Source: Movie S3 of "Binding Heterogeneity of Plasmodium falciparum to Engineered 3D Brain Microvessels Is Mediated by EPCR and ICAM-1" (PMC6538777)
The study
The authors line a 13-by-13 grid of channels in collagen gel with primary human brain microvascular endothelial cells, perfuse it with human red cells infected by Plasmodium falciparum, and test how flow, parasite variant and endothelial state affect attachment to the vessel wall.

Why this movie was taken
It is a cropped field from Movie S1, a real-time recording of perfusion with IT4var19, a clonal parasite line whose main surface adhesion protein binds the endothelial receptor EPCR. Mature-stage infected cells were enriched to about 60 to 80% and perfused at 2 × 10^7 infected cells/ml. The region has low velocity and low wall shear stress (0.15 dyn/cm2, printed on the frames). The image is greyscale, single panel; no fluorescent marker is mentioned. The printed clock counts from the start of perfusion and runs from 01:48 to 03:15 min; the caption calls it a 2-min video, taken at 36 frames/s and displayed at 360. No scale bar; flow direction and TNF-α treatment are not stated for this movie.

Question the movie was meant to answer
How do the perfused cells behave at the vessel wall over time under low flow, and how are any attached cells arranged?

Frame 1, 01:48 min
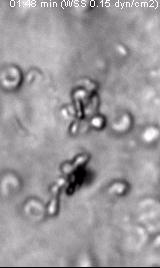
Human red cells, most of them carrying mature *Plasmodium falciparum*, are flowing over brain microvascular endothelium that lines a collagen channel. A mature parasite exports the adhesion protein PfEMP1 to knobs on its host cell's surface. In this line the main variant, IT4var19, binds endothelial EPCR, which normally helps activate protein C. In patients, such binding holds infected cells in small vessels and keeps them from being cleared in the spleen. At a wall stress of 0.15 dyn/cm2, drag is weak, so a cell touching the wall has time to form bonds. The movie tests whether cells stay, roll or leave, and whether they settle singly or together.

By 01:48 the red cells are already unevenly arranged: two multicellular clusters, one with a tail of touching, elongated cells, lie among scattered single cells. Some singles keep the dimpled disc shape of a pliable red cell, but shape alone cannot establish infection here. The very dark core of the lower cluster probably combines stacked, partly defocused cells with light-absorbing haemozoin, although debris is possible. One frame cannot separate bound from passing cells, or show whether clusters grew on the wall or arrived as aggregates; cells holding position in later frames would indicate attachment.

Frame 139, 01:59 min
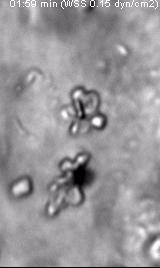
The two clusters hold firm while other cells stream past from the lower cluster toward the upper one, so the clusters are probably anchored to the endothelium, most plausibly by PfEMP1-EPCR bonds, although the movie does not show the receptor. Free cells close to the wall cover about six cell diameters per second, and nearly all the singles of 01:48 are gone within a second or two.

Contact does not guarantee capture. From about 01:50 one cell lodges against the lower core, slides round it, crosses the gap at 01:51 and hangs from the upper cluster's flow-facing end as a teardrop for about 2 s. By 01:55 it has slipped over the edge cell onto the flank, and just before 01:57 it tips edge-on and drifts away downstream. Bonds that form ahead while others break behind probably pass it from one held cell to the next.

The lower cluster does gain members. At 01:54 an elongated cell arrives beside its tail, and within the next second a ring-shaped cell drifts in and folds against the core. Both remain, caught by held neighbours, the wall or both.

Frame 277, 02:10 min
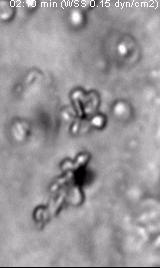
The lower cluster lengthens by a capture at its flow-facing tail, while the upper one only holds. At about 02:05 a free, ring-shaped cell drifts in from upstream, meets the tail tip and stops within about a third of a second, then stays through 02:10. The tail reaches into the oncoming traffic, so it probably intercepts cells, which then bind the exposed endothelium, the tip cell already held there, or both. The old tip also changes shape as the newcomer lands, as if pulled or pushed by it.

Touching a cluster is still not enough. From 02:03 a rounded cell slides along the side of the lower core, leaves its downstream end, and meets the upper cluster's rounded edge cell at 02:04. It then passes over that cell and is gone by 02:06, leaving the upper cluster's members and arrangement unchanged. The held cells slow it but do not keep it. Lasting attachment is therefore rare even at this low stress, probably because many encounters form too few bonds, involve uninfected cells, or occur above the wall.

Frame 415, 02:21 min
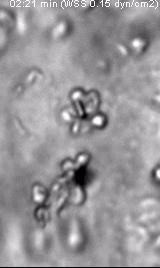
Attachment remains selective: both clusters keep their members through 02:21 while most singles pass, including a denser wave at about 02:14 that adds nothing to either cluster. The ring-shaped cell at the lower cluster's flow-facing tip has now held for about 16 s, so it is firmly retained.

That tip probably gains a partner late in this interval. Cells touch it at 02:17–02:19 and move on, but a rounded cell that settles beside the ring cell at about 02:19 is still there at 02:21, while others brush past it. A hold of about 1.5 s suggests that several bonds have formed, with the ring cell, the endothelium or both, though it is still early evidence.

One single cell arrests away from both clusters: it appears at the field's edge, level with the dark core, at about 02:16 and holds position through 02:21. Neighbours are therefore not always required, although anything beyond the field is hidden.

At 02:13 a cell overlaps the upper cluster's flank, but it is gone by 02:15 and the residents keep their arrangement.

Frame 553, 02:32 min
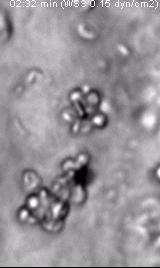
The lower cluster has entered a phase of faster growth, almost entirely at its flow-facing tail, so my earlier description of lasting attachment as rare no longer fits this site. The cell beside the ring cell folds in place at 02:21. A rounded cell then meets the ring cell, slows to about half its free speed as it works round it, and stops beside the folded cell at 02:22. A dimpled disc joins the tip by 02:24–02:25. A pale cell creeps round the rounded one from 02:28, tips edge-on, and hangs there from 02:29. A smaller body lodges on the outer edge at 02:31. Crawling before arrest suggests bonds forming ahead as others break, with held cells as the first foothold.

The same contacts also pass cells downstream. One slides round the lower core, crosses to the upper cluster by 02:25 and leaves over it. Another hangs at the upper cluster's flow-facing end, slips along its flank at 02:27, then stops in its wake at 02:28 as a crescent that stays. It probably found open endothelium to bind. The single cell at the field's edge still holds.

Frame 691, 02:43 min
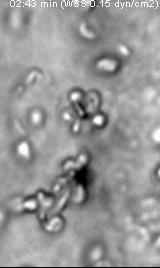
The lower cluster has switched from gaining cells to losing them, so the fast growth I described at 02:32 was brief and its newest contacts were only partly secure. The pale cell hanging on the side facing the core lets go just after 02:32. A bright cell that had crossed the tail leaves with it and drifts slowly past the upper cluster. The small body on the outer edge holds until about 02:38, then is drawn out and swept off among passing cells. The rounded cell, the folded cell, the tip disc and the elongated cells linking them to the core all stay, even when a large aggregate sweeps over the tail at 02:39.

The upper cluster shows slow crawling. A cell catches on its flank at about 02:35, rounds up, and creeps only about one and a half cell diameters in the next 3–4 s, far slower than free cells. It then loses the cluster and drifts off downstream from about 02:39. Few bonds probably form at once here, so the cell moves as each breaks.

Beyond that cluster, the crescent-shaped cell keeps its place.

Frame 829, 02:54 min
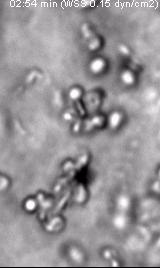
The lower cluster has settled into a stable phase, while attachment continues in the upper cluster's wake. The outermost rounded cell of the tail stays compact and in place through 02:54; the drawn-out look at 02:43 was a passing cell overlapping it. Core, tail and tip disc all persist, suggesting that the loosely held cells left earlier and those with enough bonds remain.

Downstream of the upper cluster, the crescent-shaped cell gains a partner. At about 02:46 several cells pass, and one remains joined to the crescent's near end, giving an S-shaped pair that shortens into a two-part body by 02:50. A cell that has just been slowed by the cluster is probably easier for the next held cell to catch. The solitary cell at the field's edge also seems to gain a neighbour from about 02:49.

The upper cluster itself gains something small. A dark body, smaller than a red cell, approaches past the lower core at 02:48, slows steadily along the rounded edge cell, and lodges on the flank cell's downstream edge by 02:49, where it stays. It may be a compact parasite-filled fragment or debris. Other contacts still pass.

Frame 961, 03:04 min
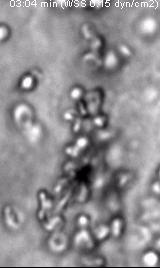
Aggregates begin to strike the clusters, and one probably dislodges a resident. At about 03:03 a compact clump runs into the lower cluster's flow-facing tail and breaks around it. The outermost rounded cell, held since 02:22, starts to move at once, creeps along the cluster's side as if still making short-lived bonds, and drifts free by 03:04. Its exposed position and few neighbours probably left it the weakest; the more connected cells stay.

A second aggregate creeps slowly along the field edge from about 03:03, beside a cell that arrested there alone at 02:56. At 03:04 it breaks loose, and its cells flood the space around the lower cluster. This is a surge of traffic, not yet growth, and the solitary cell beside it still holds.

Downstream of the upper cluster, attachment grows. At about 03:02 a curved cell touches the upper cluster's rounded cell, slides along its flank and within half a second lodges against the two-part body, where it stays through 03:04. The cluster again seems to slow a cell that a neighbour downstream then captures. The upper cluster keeps its members.

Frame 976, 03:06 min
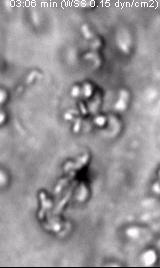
The surge was traffic rather than growth: it clears within about a second, leaving both clusters essentially intact, so their resident cells are bound firmly enough to survive repeated contact. By 03:05 the gap between the clusters and the space beside the core have largely emptied, and the ring-shaped cell lying just beyond the tail at 03:04 has gone. Cells overlap the upper cluster heavily early in that second, yet its rounded edge cell and the members around it reappear in the same arrangement. Crowding therefore raises encounter frequency without ensuring capture, probably because contacts are too brief to form enough bonds.

Downstream, the curved cell against the two-part body remains through 03:06, strengthening the case for capture there, and the solitary cell at the field's edge beyond the lower cluster also outlasts the surge.

One pale disc leaves the lower core and then slows markedly beside the upper cluster's rounded cell at the flow-facing end. It, a bright cell beside the cluster's edge cell and a pale cell at the tail tip are new contacts at 03:06, not established captures.

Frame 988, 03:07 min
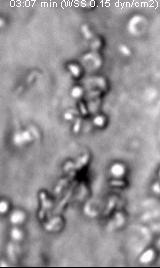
Two passing cells crawl over the upper cluster, while the resident cells hold. The bright cell beside the cluster's edge cell barely moves for about half a second, then pulls away toward the two-part body. Free cells would have covered several cell diameters in that time. A pale disc likewise slides from the rounded cell at the flow-facing end along the flank, reaching the downstream side by 03:07. Both probably make and break short-lived bonds with held neighbours or endothelium, so contact with a cluster delays cells without always keeping them.

A string of cells enters beside the lower cluster. Its leading members, one round and one edge-on, move from beside the tail toward the core, while those behind pile up and slow beside them. Cells travelling together may arrive as a group and present several binding surfaces at once, but nothing shows yet whether any will stay.

The curved cell against the two-part body still holds, while the pale tail-tip contact from 03:06 has left. By 03:07 the crawling cells nearly bridge the gap between the upper cluster and the body; neither is shown to be captured.

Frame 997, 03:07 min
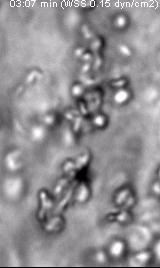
A group of cells arrests beside the lower cluster out of a travelling string, while the cells crawling on the upper cluster let go. The string's leading round and edge-on cells move on, but at about 03:07 a rounded cell and a smaller body behind them stop beside the lower core and hold almost still as others pass. This suggests wall attachment away from the clusters, perhaps because the string brought several cells into contact together, although under a second of holding is weak evidence.

At the upper cluster, the pale disc slides off the downstream side, crosses the gap at about half the speed of free cells near the wall, and overlaps the curved cell against the two-part body. The flank cell beneath it, with its dark upper edge, reappears in place, as do the edge cell and the members on the oncoming side. The cluster's own cells therefore did not rearrange. The bright crawling cell also leaves, passing the two-part body at close to free speed, so its bonds were transient. The lower core and tail are unchanged.

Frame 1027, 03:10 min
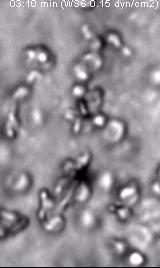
A new attachment site beside the lower cluster is probably becoming established, while the bridge at the upper cluster fails. The rounded cell and smaller body next to the lower core keep their places from 03:07 to 03:10. Two further cells crowd them during 03:08. One holds beside the smaller body for nearly a second, then slips off toward the lower core. These early residents therefore attract contacts without keeping them all. The bright solitary cell at the field edge upstream of that pair still holds.

The cells nearly bridging the upper cluster and two-part body clear by 03:08, leaving a curved cell against the body and the cluster's core unchanged. Strong bonds thus seem confined to these resident cells; the rest were in transit. At 03:10 another cell spans that gap, and a disc touches the upper cluster's rounded cell on the oncoming side.

A compact group also appears at the field edge beside the lower tail, and a chain of cells passes on the far side of the upper cluster. If the group is moving, some cells may travel as preformed aggregates; neither group is yet shown to be captured.

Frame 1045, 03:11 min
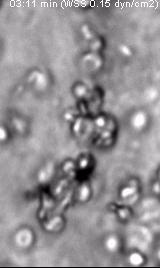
Some red cells are travelling as preformed aggregates, which the last interval could not establish, and the resident cells withstand their contact. The compact group near the field edge at 03:10 leaves almost at once, so it was in transit. Another enters beyond the lower cluster, passes between its tail and the neighbouring pair, and is the knot now against the upper cluster's oncoming side. It covers roughly sixteen cell diameters per second, more than twice the speed of singles near the wall, so much of it probably rides above the wall in faster flow. Infected cells may bind each other or uninfected cells before reaching the wall, but the frames do not identify the bonds.

The pair beside the lower core stays after the aggregate passes it, and so does the bright solitary cell at the field edge, although the aggregate swept alongside it first. This supports real attachment at both. The curved cell against the two-part body reappears unchanged after heavy crowding. The bridging cell has left, and the disc slides along the upper cluster's flank and leaves too. The knot's own capture is unproven.

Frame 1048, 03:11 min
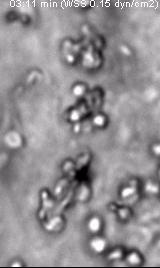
The aggregate is not captured: within about a third of a second it sweeps from the upper cluster's oncoming side, over the cluster as a dark mass, and on to the two-part body, where a group of the same size now overlaps the resident cells. Its pace hardly changes on the way, so it probably passed slightly above the wall or touched too few receptors, and drag on its large profile carried it on. By contrast, single cells that touch this cluster are often slowed, which suggests that they travel closer to the surface.

The upper cluster's rounded cell on the oncoming side holds through the collision. The neighbouring edge looks reshaped, with cells tilted on their bonds or newly overlapping.

The lower core and tail and the pair beside them all hold, strengthening the case for firm attachment. The bright solitary cell at the field edge upstream of them is also still in place, but a chain of other cells has now reached it. They are either a passing string or an early gathering, with no capture yet shown.

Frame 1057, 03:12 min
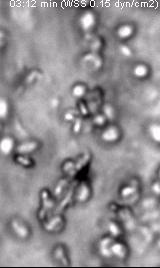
Most attached cells withstand heavier traffic, but the solitary cell at the field edge is probably dislodged. It had held since 02:56, yet once the chain of cells reaches it, the bright cell in its place starts to creep toward the pair beside the lower core, in company with a chain member. By 03:12 both are near the pair and its original spot is empty. Contact with moving cells probably broke enough bonds to free it, while slow creep rather than a clean departure suggests that bonds kept re-forming ahead. Having no held neighbours may have made it more vulnerable.

The group crowding the two-part body clears at once, leaving that body and its attached cell, so it was in transit. At the upper cluster, an elongated, edge-on cell reappears as the aggregate leaves and then holds, so much of the reshaping I described was probably overlap. A loose group passes outside the lower cluster's tail and moves on level with the gap between clusters.

The upper cluster's rounded cell on the oncoming side stays but meets a different neighbour almost every moment. Its latest contacts are not yet captures.

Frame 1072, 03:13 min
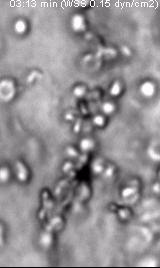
The wall-bound population is holding steady while passing cells keep testing it. The site beside the lower core keeps the rounded cell and the lower body it has held since 03:07; when the surrounding crowd clears by 03:13 they are unchanged, with nothing added. Cells creeping up from the field edge do slow there, and for about half a second they crowd the pair's oncoming side. They then slip past toward the lower core and are gone, so the pair delays cells without keeping them. The edge site they came from stays empty.

At the upper cluster, the rounded cell facing the flow meets a changing series of elongated, bright and ring-shaped cells, none of which lasts. Its own bonds survive, but being exposed to traffic is evidently not enough to recruit a lasting partner. Cells also cross the two-part body, yet its attached curved cell reappears.

By 03:13 new cells touch the lower cluster's core and tail, and two more lie along the upper cluster's flank. These are contacts, not yet captures.

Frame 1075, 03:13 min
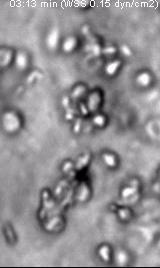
The latest contacts fail within a second, while the cells already bound stay put. The bright cells at the lower cluster's core and beyond its tail leave, exposing the same core members and the disc at the tail tip. The two beside the upper cluster's flank also go, so none of the contacts I left open was captured. They probably formed too few bonds before drag carried them on, or passed above the wall.

Where they overlapped the upper cluster, a broad oval cell now lies over the flank, hiding the paler resident with the dark upper edge that was visible there at 03:13. It is most likely another cell crossing the cluster, and only persistence would show otherwise. The rounded cell facing the flow keeps its place beside it.

The group beside the lower core and the two-part body with its curved partner also hold. Attached cells thus remain mainly in clusters and small groups, beside wall that is largely bare. A bright cell now spans the gap from the upper cluster toward the two-part body, where earlier bridges failed.

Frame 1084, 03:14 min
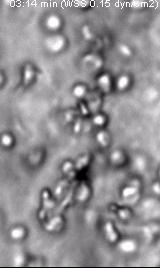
Both clusters keep their firmly bound cells through another second of traffic, and the latest contacts fail again. The broad oval cell on the upper cluster's flank vanishes almost at once, exposing the paler resident with the dark upper edge, which then stays; the oval was a passing cell. The bright bridging cell also leaves, while the curved cell against the two-part body reappears and holds.

A bright cell moves from beside the lower core, past the rounded cell and along the upper cluster's flank without stopping. Another approaches the rounded cell facing the flow and slows, probably through short-lived bonds or the cluster's slower surrounding flow, though its identity between frames is not certain. It touches that cell at 03:14, with no capture yet shown.

The lower core, tail and neighbouring group survive crowding unchanged, so bonds in these resident cells outlast encounters that rarely add new members.

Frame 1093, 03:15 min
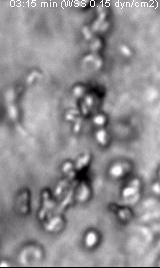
The upper cluster has probably captured a cell at its flow-facing end. The cell that touched the rounded resident at 03:14 keeps its place through 03:15, even as a ring-shaped cell briefly meets its oncoming edge and leaves. This weakens my earlier view that this exposed site cannot recruit a lasting partner. Slowing against a held neighbour probably allowed enough bonds to form, with the endothelium, the neighbour or both, though a hold of about a second is only early evidence.

Other contacts remain brief. Cells beside the lower core keep changing while the group there holds, and the dark patch newly overlying the upper cluster's wake side is probably a passing cell. The two-part body and its attached curved cell persist.

By 03:15, retained cells lie mainly in clusters and small groups beside largely bare wall. Repeated capture beside held cells could produce this pattern, but so could patchy endothelial receptors, which are not visible here.

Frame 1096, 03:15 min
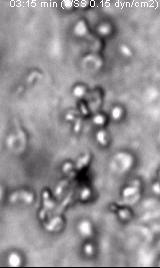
The bound population ends the recording intact while its passing neighbours turn over again. At the upper cluster, the newly captured cell still sits on the flow-facing side of the rounded resident, modestly strengthening the case for capture. The dark patch on the wake side has cleared, re-exposing the paler resident with its dark upper edge, so the patch was indeed a passing cell. Another rounded cell now lies just off the flank, with no capture shown.

The lower core and tail hold, as does the group beside them. One cell on the core's flow-facing side looks smaller and brighter, probably from tilting on its bonds or from a passing cell lying over it. The curved cell in the upper cluster's wake also stays, although different cells now crowd the far part of the two-part body.

Under this weak drag, durable adhesion therefore remains concentrated in clusters, amid many failed contacts. PfEMP1-EPCR bonds probably anchor them, but the movie cannot separate these from cell-cell bonds.

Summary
Red cells, most carrying mature *P. falciparum*, flow over brain endothelium under weak drag, from the lower cluster toward the upper throughout. In this line, PfEMP1 variant IT4var19 can bind endothelial EPCR and probably anchors the cells that stay, though no receptor is visible and earlier work finds its binding only partly EPCR-dependent (PMC8831842). Two clusters present at 01:48 keep their places to 03:15, while most other cells pass. The lower cluster's flow-facing tail captures cells from 01:54, fastest at 02:21–02:31, then loses loosely held ones by 02:38 and another at 03:03, just after an aggregate strikes it. The upper cluster's core barely changes, but its wake gains a crescent at 02:28, a partner at 02:46 and a curved cell at 03:02. A pair arrests beside the lower core at 03:07. Many cells crawl over held cells before arresting or leaving. Aggregates at 02:39–03:11 sweep past without dislodging most residents, although a solitary cell held since 02:56 is probably freed at 03:11–03:12. A flow-facing cell is probably captured at the upper cluster at 03:14–03:15.

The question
At low flow, most cells pass or touch briefly, some crawl slowly along held cells, and a minority attach and hold, mainly in multicellular clusters with a few alone. The movie answers this clearly for persistence and arrangement. Comparing 01:48, 02:43 and 03:15 shows the retained clusters; 02:43 shows the enlarged tail, and 03:07–03:15 the new site beside it. Cluster growth by adding single cells is seen directly, but the original clusters formed before 01:48, so their origin is unseen. Slow crawling on held cells is clear, and a few cells tip edge-on as they go, but sustained rolling on bare endothelium is not established. The answer is only partial for mechanism: infection status, receptor use, and wall versus cell-cell bonds cannot be read here. The effect of flow cannot be read from this one field; a companion recording at 2.5 dyn/cm2 covers a different region at a later time.

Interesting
1. Held cells seem to relay others downstream. Cells slide round the lower core, cross to the upper cluster, slip along its flank, then leave (01:50–01:57, 02:23–02:25); others come off that flank and arrest in its wake (02:27–02:28, 03:02). I am fairly sure of the paths, less of the cause, since slower flow around clusters could also delay cells. Tracer beads, EPCR staining and capture maps across many clusters would separate these.

2. Some cells travel as compact groups before touching this wall (02:39, 03:03–03:04, 03:10–03:11), yet are not kept. One moved more than twice as fast as near-wall singles, so it probably rode above the surface. They could be rosettes with uninfected cells, clumps of infected cells, or groups shed elsewhere. Confidence is moderate. DNA-labelled parasites, imaging at the inlet, and aggregate-dispersing treatment would test this.

3. Edge and solitary cells leave while core cells persist, and two losses, at 03:03 and 03:11–03:12, follow contact with groups of passing cells. Bonds may accumulate with time or neighbours, but the 03:03 loss came after about 40 s of holding, so neighbours or exposure may matter more. Confidence is moderate. Tracking dwell time against contact number, with EPCR blockade and stepped shear, would test it.

